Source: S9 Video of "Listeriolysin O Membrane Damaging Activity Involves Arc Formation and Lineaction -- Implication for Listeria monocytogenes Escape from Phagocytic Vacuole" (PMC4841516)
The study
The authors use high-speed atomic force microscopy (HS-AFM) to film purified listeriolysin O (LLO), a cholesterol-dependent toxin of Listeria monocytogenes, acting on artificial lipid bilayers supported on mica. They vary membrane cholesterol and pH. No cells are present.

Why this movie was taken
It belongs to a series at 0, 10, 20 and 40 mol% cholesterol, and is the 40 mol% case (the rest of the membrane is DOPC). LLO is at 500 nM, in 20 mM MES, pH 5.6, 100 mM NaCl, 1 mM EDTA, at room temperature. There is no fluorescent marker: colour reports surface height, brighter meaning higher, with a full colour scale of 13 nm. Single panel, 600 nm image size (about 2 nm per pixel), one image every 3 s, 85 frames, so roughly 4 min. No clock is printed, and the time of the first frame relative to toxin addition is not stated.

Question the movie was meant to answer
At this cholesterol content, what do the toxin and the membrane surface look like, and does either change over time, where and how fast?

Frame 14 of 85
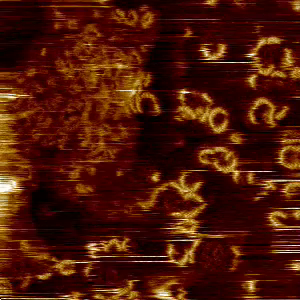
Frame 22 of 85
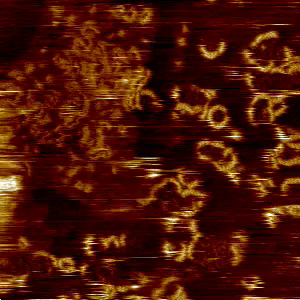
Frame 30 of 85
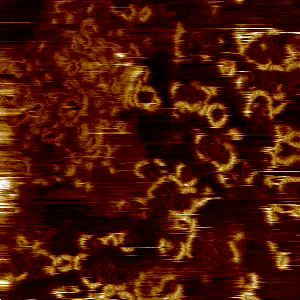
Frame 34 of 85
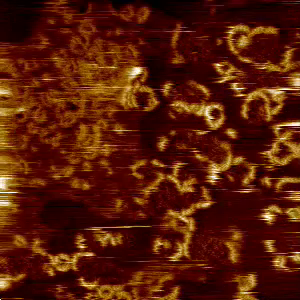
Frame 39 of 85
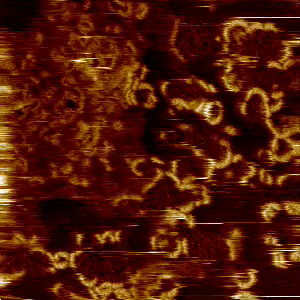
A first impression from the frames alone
A solitary arc stays quiet for tens of seconds, then a grainy patch opens quickly beside a lower-looking strand. Seen: a U-shaped arc stands on smooth ground from about frame 8 to 25 with no obvious grain inside. Between about frames 25 and 30 it shortens and breaks up. A thin strand becomes clear nearer the plateau, and the ground between strand and fragments is grainy by about 34-39. The strand stays dimmer than most arcs on the same ground to the end. Known: cholesterol-dependent toxins lose height when they go from prepore to pore, and arcs can perforate. Inference: this is the best candidate for a delayed insertion event, a dormant prepore arc followed by sudden opening and a lower oligomer at the new rim. The strand marks the later limit of the patch early and then hardly advances. A separate mobile arc docking there by chance is the main alternative.

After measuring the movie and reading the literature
Quiet toxin arc vanishes as membrane patch opens
One toxin arc sat on the membrane for about a minute and then disappeared almost completely within about 15 seconds as rough ground spread around it, while a separate, lower toxin strand about 60 nm away formed from spots that were already there.

Three tests cannot be run here: calibrated height, an insertion-locked toxin, and leakage. A fourth, whether the arc is lowered in place, came out against the first reader's idea.

The arc itself is real, as one event. A flickering spot becomes a clear U by frame 7 and remains until about frame 25, roughly 55 s, at times almost closed. With drift removed, the bright share of its footprint then falls from 0.88 in frame 25 to 0.09 in frame 30, about 15 s, left side first. Over the same interval 17 of 18 other tall arcs kept 0.44-0.98 of theirs, so a tip change is unlikely.

A wait of about a minute followed by piecemeal loss is what the authors show in Fig 2d,e and S4 as prepore-to-pore transition. The general event is therefore in the paper, and this corner of the movie appears in Fig 3c, where the ellipse marks the neighbouring loop.

The proposed link to the strand fails. The strand is lower than the loop arm in 24 of 24 frames, and it barely moves after drift correction. But spots lay on its line from about frames 7, 17 and 22, and they joined about 60 nm away while much of the U remained. The strand is a separate object. Its height matches arcs on the plateau (127 for both), but a dark trench beside it leaves a scan effect possible.

What became of the U is unknown. Its left and bottom parts end at ground level, 57 and 53 against 57 around, with no ridge at pore-like height. Streptolysin O arcs, by contrast, stay visible after lowering. Insertion, dispersal and sliding into the neighbouring loop all remain open.

The opening was not clearly sudden. Grain between U and strand rose stepwise from the start; one smooth control stayed flat to frame 28 while another also rose. Whether the U's inside was already perforated is unsettled. The plateau-facing side of the U went first, so the patch could have reached the U as easily as come from it.

I had considered that low rims stay still while tall rims move. Across 72, 78 and 69 rim pieces, height and movement were unrelated, and I drop it.

Of three other movies, S4 repeats the dwell and loss cleanly, S5 partly, and S8 shows arcs opening patches without a clear quiet phase. The finding is mostly known behaviour, with one misassigned strand.

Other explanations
1. The strand is the U after height collapse. For: lower raw height. Against: precursors 60 nm away while the U was present; the footprint returns to ground. About 4%.

2. The patch spread from the plateau side and undermined the U. For: middle spot at frame 22 and rising grain before the loss at 26-30; the left, plateau-facing part of the U goes first. Against: grain also near the U, direction not resolved. About 40%.

3. The U detached, dispersed or slid into neighbours without inserting. For: footprint at ground level, right fragment remaining, loop arm arriving at x~222 by frame 39. Against: resembles S4, which the authors read as insertion. About 40%.

4. The strand's low height is a scan shadow from the plateau. For: dark trench of 19-30 units beside it. Against: plateau arcs have the same raw median (127; open arcs 175), but they lie in the same zone, so this is weak. About 20%.

5. Tip change or repeated frames. Against: consecutive frames differ; 17 of 18 other tall arcs remain. Below 3%.

Rivals overlap and do not sum to one.

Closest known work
Nearest: PMC4841516 (source paper, opened). Same: dwell, piecemeal loss of tall arc, patches opening from arcs. Left over: this U's return to ground level and the separate low strand, each n=1.

PMC9884259 (passages opened): HS-AFM of streptolysin O; height drop travels along arcs at about 50-100 nm/s and all parts end in a lower but visible state. Differs: much faster, and here no lower arc remains in place.

PMC4381977 (passages opened): suilysin; mobile prepores, pores about 7.5 nm high, arcs perforate. Differs: disulphide-triggered, slower imaging.

PMC9457685 (passages opened): perfringolysin O arcs insert before ring completion, stochastically, and can keep growing. Differs: fluorescence without arc images.

PMC4043118, PMC4823331 (search entries only): pneumolysin arcs as pores.

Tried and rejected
- Low rims static, tall rims moving: Spearman -0.03, -0.09, 0.00 (p 0.78, 0.45, 0.99) in three overlapping intervals. Rejected.
- U lowered in place: footprint at ground level for left and bottom. Not supported; a very low state cannot be excluded.
- Skeleton length as a rate: too noisy; replaced by drift-corrected footprint.
- Conversion to nm: palette height scale unknown.
- Global phase correlation as drift: replaced by landmarks.
- Median grain score: too noisy; capped mean used.
- Grain inside against outside the U: not significant.
- S4 residue height: background jumps between frames, so only loss of bright area is used.

